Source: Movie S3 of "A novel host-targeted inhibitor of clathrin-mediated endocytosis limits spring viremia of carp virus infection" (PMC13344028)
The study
The authors test whether cryptotanshinone (CPT), a plant-derived compound, affects infection by spring viremia of carp virus (SVCV), an enveloped fish rhabdovirus, in EPC cells (a fathead minnow skin line) and in juvenile carp. Part of the work follows single labelled virus particles on living cells.

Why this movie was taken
It is the control for an experiment in which the cells, not the virus, were pretreated before virus was added. These cells received the solvent DMSO, without CPT; a companion movie shows CPT-pretreated cells. The virus was labelled with the lipophilic dye DiD (excited at 633 nm), presumably the red signal; the grey image is transmitted light showing the cell. Single panel, live confocal imaging at 25°C. The methods give one image every 3 s for up to 10 min; the file has 35 frames, with no printed clock or scale bar, so whether each frame is one 3 s step is unsure. Pixel size is not known.

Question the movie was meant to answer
Where are labelled virus particles on a control cell, and do they move over time, and if so how?

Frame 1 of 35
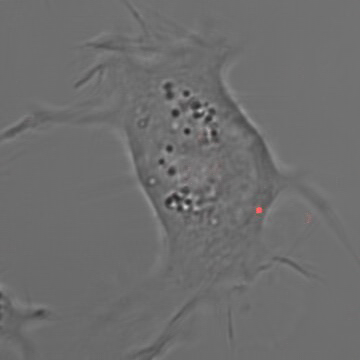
An EPC cell, a fish skin cell treated only with DMSO, is meeting SVCV whose lipid envelope presumably carries DiD. Rhabdoviruses are known to attach through their surface glycoprotein G, enter mostly by endocytosis, and fuse with the endosome membrane once its interior acidifies. A particle held at the surface usually jitters or drifts with the membrane, whereas one inside a vesicle can be carried along actin or pulled in directed runs by motors on microtubules. The movie asks which of these motions a particle shows when the host cell has not been exposed to CPT, giving the baseline for the pretreated cells.

The cell looks attached and healthy: it is well spread, with long thin processes anchoring it, and vesicles or lipid droplets, probably, crowd its central cytoplasm. One compact, bright DiD spot lies just inside the cell's concave margin, at the base of a process and well away from that vesicle-rich region. It could be one virion or a small clump, since either would blur to a similar spot. A single optical view cannot tell whether it sits on the plasma membrane or in a vesicle just beneath it. The much fainter signal among the vesicles and beyond the margin is too weak to call virus. One frame says nothing yet about motion.

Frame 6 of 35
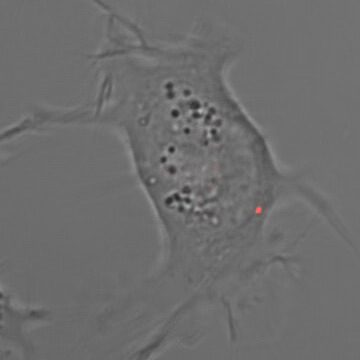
The DiD-labelled virus stays tethered at the cell's edge, wobbling slightly between frames and returning to its starting place with no net travel. The spot remains compact and bright, giving no sign of dye spreading into host membrane as fusion might produce. Confined jitter fits a virion bound to receptors on the plasma membrane, or one in a pit or vesicle probably caged by cortical actin. It argues against a motor-driven run so far, although five steps (about 15 s if each is 3 s) are few.

The host is far from inert. Its thin peripheral folds, probably actin-driven ruffles, swing and split beside the upper processes, and the curved fold below the virus shortens and fades. The margin beside the virus barely moves, and the central vesicles only shuffle, so the particle sits in a locally quiet stretch of an active cell. The faint patch beyond the margin has vanished, supporting noise or a passing unbound particle.

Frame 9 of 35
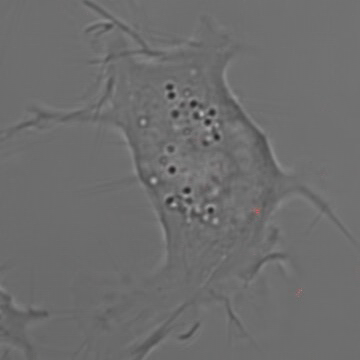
The DiD-labelled virus holds its position beside the margin, shifting inward by no more than its earlier wobble, so it is still confined. Its signal stays strong for one more frame, then falls sharply over the next two. Fusion could dilute DiD into host membrane, but the focal plane is shifting too: central vesicles or droplets change between dark and bright centres, while thin processes and straight fibres, probably actin bundles, sharpen. The virus has therefore more likely left the focal plane than lost its envelope, though its own vertical movement could contribute. If focus is moving toward the substrate, as the sharper fibres suggest, the virus sits higher, on the upper membrane or inside the cell.

Some of the fold movement I earlier attributed to ruffling may also be focal change. A faint, diffuse signal appears outside the cell beyond the lower fold in the last frame only; it could be a drifting particle or noise.

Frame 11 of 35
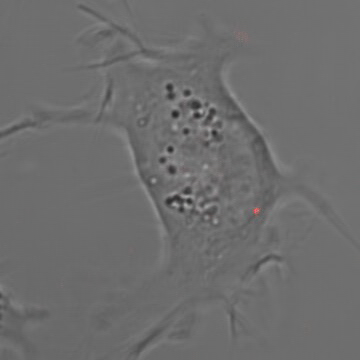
The DiD-labelled virus is still intact and held near the edge. Its signal gathers back into a compact spot in the next frame, at roughly 70% of its earlier strength, and stays so in the one after, hardly displaced. Dye diluted into host membrane by fusion would not gather back into a spot, so most of the dimming was focal, or the particle briefly bobbed vertically. The plane does shift back: straight fibres blur and the central droplets regain their earlier contrast. This strengthens the case that the virus sits above the substrate-level fibres, on the upper membrane or inside the cell, though it cannot separate these. The incomplete recovery suggests that the particle has also moved slightly in depth or lost a little signal.

Beneath the wobble, small steps since frame 4 have nearly all gone the same way, and the virus now lies about three-quarters of a spot-width inward of its starting place. That is too little for motor transport and still fits a receptor tether or a cage of cortical actin, but the cage may be creeping. Faint, diffuse signals outside the cell turn up somewhere different in each frame, finally near the upper processes. They are probably unbound virions diffusing through the medium, or noise, and contrast with the held particle.

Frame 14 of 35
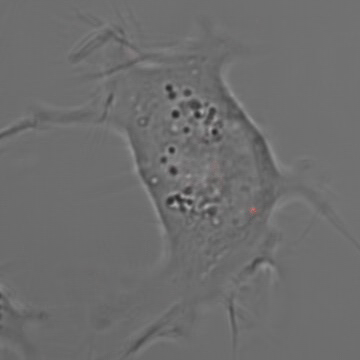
The DiD-labelled virus stays in place for one more frame, then creeps inward over the next two, away from the margin, by about half a spot-width. The step is too short to call a motor-driven run, but it continues the slow inward tendency of the preceding frames. The concave margin beside it meanwhile bulges slightly outward as its arc becomes rounder, so edge and virus move apart; the retreating edge is not what carries the particle inward. Deeper cortical actin could still drag a tethered virion, and a vesicle starting inward would look the same so far.

The spot dims to less than half its peak and loosens slightly. The central droplets and the straight fibres along the opposite margin keep the same contrast, unlike in the earlier dimming, so the plane has not shifted noticeably. The particle itself has probably moved in depth; gradual dye loss or bleaching cannot be excluded.

A second DiD signal flashes beside an upper process for a single frame, as a short streak, and is gone in the next, leaving at most a faint haze nearby. This is probably a free virion moving during the scan without being captured, which supports the earlier reading of the scattered outside signals. The fold below draws inward and curls, and the upper folds swing and open into a flatter sheet, so the cell edge remains active.

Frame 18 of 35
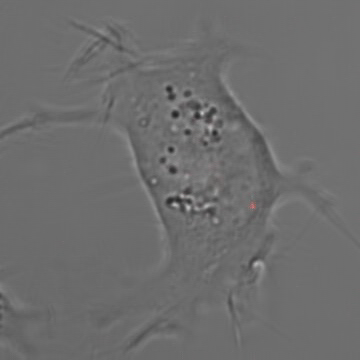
The DiD-labelled virus begins to drift slowly along the cell edge, toward the base of the neighbouring process rather than deeper into the cytoplasm. It barely moves for two frames, then shifts the same way in each of the next two, for a total of about one spot-width. The earlier inward creep has therefore not continued as a run toward the cell centre.

Nearby cytoplasmic granules hardly move, so bulk flow of the cytoplasm is unlikely. The concave margin shifts by only a small fraction of the virus's displacement, so the visible edge is not carrying it. A surface-bound virus sliding over the membrane or dragged by cortical actin remains possible, and so does a slowly moving vesicle. The DiD spot loosens for one frame and tightens again, with no sign of fusion.

The fold below draws inward and curls into a tight hook, probably through local actin remodelling. Two other DiD signals appear for one frame, beyond an upper process and far from the cell, then vanish, consistent with unbound virions passing through the medium.

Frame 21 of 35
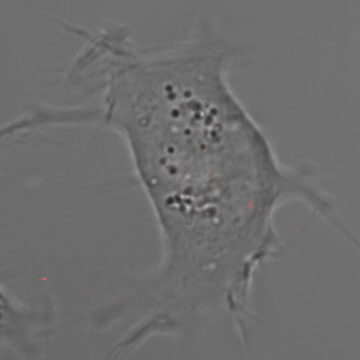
The DiD-labelled virus is still held near the cell edge. It stays put for one frame, steps toward the base of the neighbouring process, then falls partly back, ending less than a spot-width from its start. This back-and-forth fits slow wobble on a tether or in a cortical cage better than motor-driven transport. In the last two frames the spot dims and loosens while the cell's own structures keep their focus, so the particle has probably shifted in depth; fusion is not excluded, but no spreading into the membrane is evident.

The cell edge below the virus remodels much faster. The curled hook unrolls within two frames into an elongated fold along the margin, probably through actin rearrangement. The virus does not follow, so it is probably not mechanically coupled to that fold.

Over the same frames, a thin pale streak in the cytoplasm well inside that fold thickens, shortens into a two-lobed body and grows more contrasted. Because focus is steady, this looks like real reshaping, perhaps a tubular or flattened fluid-filled compartment swelling and rounding up. It carries no DiD signal, so nothing links it to the virus.

Brief DiD signals appear elsewhere, ending with a sharp streak in the gap near the adjoining cell; they are probably unbound virions.

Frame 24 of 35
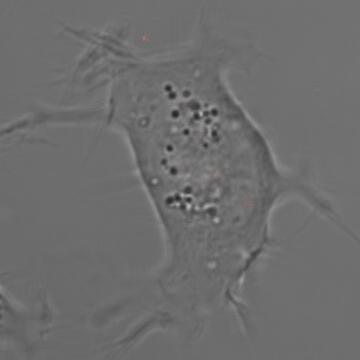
The DiD-labelled virus remains near the cell edge, but its signal fades and spreads over the whole interval. It shifts inward by less than a spot-width, so there is still no directed transport. The host's droplets keep nearly the same contrast, which makes a large focal shift a weaker explanation than for the dimming at frame 9. The particle has probably moved in depth by itself, perhaps with a patch of membrane or in a vesicle. Bleaching from repeated scanning, or dye diluting into host membrane by fusion, would look similar. Recovery of a compact spot would favour movement in depth.

A sharp DiD signal in the medium above the upper processes, seen only in the last frame, shows that detection has not failed; it is probably an unbound virion.

The two-lobed pale body in the lower cytoplasm becomes a compact, nearly round one in the next frame and then holds its shape, as a vacuole or large endosome pulled round by its membrane tension would. The fold nearer the edge tightens into one continuous, straighter ridge, and a short side branch becomes clearer at the lower process, probably through continuing actin remodelling. The virus again does not follow.

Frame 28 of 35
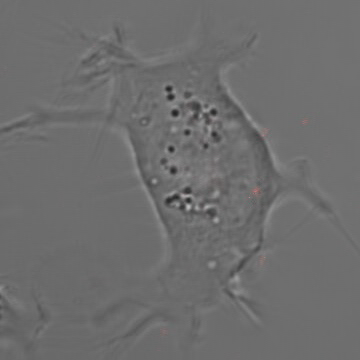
The DiD-labelled virus makes its largest and fastest displacement so far, nearly three in-focus spot-widths in two frames, obliquely toward the base of the neighbouring process. The movement runs along the edge and outward, away from the cell centre, undoing the recent inward creep. The particle is caught part-way in the first frame and then pauses, slipping back slightly, which suggests one particle rather than two. Neighbouring droplets stay put and the margin below pulls inward, so neither bulk flow nor simple dragging by that edge explains the step. A brief motor- or actin-driven vesicle run is possible, but so is a surface-bound virion released from one tether and caught by another. The spot also brightens and becomes more compact, which supports my earlier idea of movement in depth and argues against bleaching or completed fusion as the cause of the last fading.

More DiD signals appear outside the cell. One lies beside the upper side margin in three successive frames, first jumping far along it toward the process and then moving little, touching the edge. It may be a virion meeting the membrane repeatedly, although separate particles could look the same. The host raises a thin fold on the neighbouring process and extends the lower branch, probably through actin assembly.

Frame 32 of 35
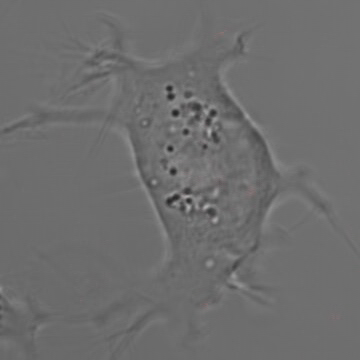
The DiD-labelled virus stays near the cell edge and moves back inward by about one in-focus spot-width, most of it in a single step, undoing part of its last displacement. That reversal favours hopping between tethers or cortical compartments over the start of sustained motor-driven transport. Its signal stays strong for one frame, then fades steadily to a loose haze. The central droplets and the fibres beside the opposite margin change very little, far less than in the dimming at frame 9, so a focal shift is not the main cause. The particle may have moved in depth, or lost dye through bleaching or fusion; no recovery has yet been seen.

The signal near the upper side margin turns back in the next frame, moving away from the process and off the edge, then fades and is gone within two more frames. If it was one virion, it was not stably captured. Other DiD signals flash in the medium, and one appears at the lower cell edge only in the last frame, too briefly to call binding.

The host's lower process fans into two branches and an upper process bends into a kink, probably through actin remodelling, while the virus follows neither.

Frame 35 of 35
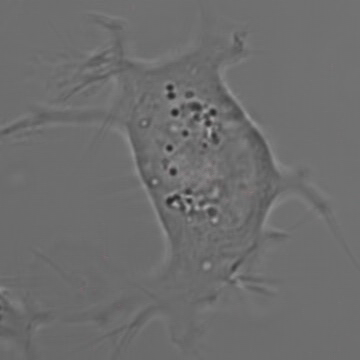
The DiD-labelled virus ends the movie near the cell edge, fading from a loose haze to a barely detectable smear without moving more than about half a spot-width. Focus is unlikely to be the main cause, since the central droplets and the fibres beside the opposite margin keep nearly the same contrast; a line sharpening in the gap below is more local. Movement of the particle in depth, bleaching or fusion remain possible. With no recovery before the movie ends, the last fading cannot be read as entry. Over the whole movie, this particle shows slow, partly reversible wandering and one quick hop along the edge, leaving it about four in-focus spot-widths from its start, with no sustained run toward the cell centre. One particle followed briefly cannot represent all virus on control cells.

Two broken DiD signals flash in the same frame, one just off the lower fold and one farther out in the medium, and vanish by the next; they are probably unbound virions moving during the scan. A thin spike beside the lower margin, faint at first, becomes distinct, perhaps a growing filopodium or one coming into focus. The lower branches separate further, so the host's edge remains active.

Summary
SVCV must attach to an EPC cell and, as in other rhabdoviruses, probably enter by endocytosis before fusing (PMC3280520). This DMSO-treated cell stays well spread and active. At the start (0 s) one DiD-labelled particle or small clump lies just inside its concave margin. It wobbles, then creeps slowly inward by nearly two spot-widths through frame 15 (about 42 s if each frame is 3 s) while the edge beside it moves slightly the other way. It then drifts unevenly along the edge toward the base of the neighbouring process. Between frames 24 and 26 (about 69–75 s) it makes its one quick hop, nearly three in-focus spot-widths along the edge and outward, and afterwards slips back inward by about one. It ends (about 102 s) roughly four spot-widths from its start. My repeated "confined" therefore understated its travel. Nearby droplets stay put, so bulk flow is unlikely. Only the dip at frame 9 matches a shift of the focal plane. Later dimming happens with the cell's own focus steady, and it recovers around frames 25–28, pointing to movement in depth; the final fading (frames 30–35) is unresolved. A DiD particle in the companion movie stays bright throughout, so bleaching alone is unlikely if settings matched. Other DiD signals flash outside the cell, probably unbound virions. The host's lower edge curls, straightens and sends out spikes, probably through actin remodelling.

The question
The movie answers partly. The one persistent DiD particle lies at or beneath the surface near the cell margin, and it does move: slowly inward, then along the edge, with one brief fast hop and partial reversals, ending farther from the margin than it began. No fast, sustained run toward the cell centre appears. In mammalian cells, most single VSV particles wander randomly on the surface, on average for about two minutes before clathrin is detected, and many show rapid directed movement only after the clathrin coat is lost (PMC2667253). A surface virion not yet taken up would therefore fit this record, and so would a slowly moving vesicle. Without depth information or an entry marker, the two cannot be separated. In the companion movie of a CPT-pretreated cell, one particle stays within about one and a half spot-widths, but another travels inward by several and fades, so single tracks do not by themselves separate the conditions. One particle and uncertain timing here limit the conclusion.

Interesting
1. A thin pale streak in the lower cytoplasm thickens at frames 18–19, becomes two-lobed by frame 20 and is a compact, nearly round body by frame 22; it persists to the end, shifting slightly inward. Focus is steady then, so the rounding is probably real. It coincides with the unrolling of the curled fold but lies well inside it, so formation as a macropinosome from that fold is only a guess. A tubular vacuole or endosome rounding up is as likely. It carries no DiD. Fluid-phase dextran and z-stacks would test this.

2. The particle's later path lies along a faint curved outline around a smooth region beside the droplets, possibly the nucleus. It may be guided by perinuclear structures, or simply lie on the membrane above. Confidence is low. Nuclear, microtubule and membrane labels, with nocodazole or actin inhibitors, would distinguish these.

3. DiD signal is present beside the upper side margin in frames 26–30, moving toward the neighbouring process, touching the edge at frame 28, then turning back and fading. This could be brief, reversible contact before stable binding. Confidence is low, since most steps are several spot-widths and separate virions could look alike. Faster imaging near the membrane and blocking glycoprotein G with neutralizing antibody would test it by measuring dwell times.

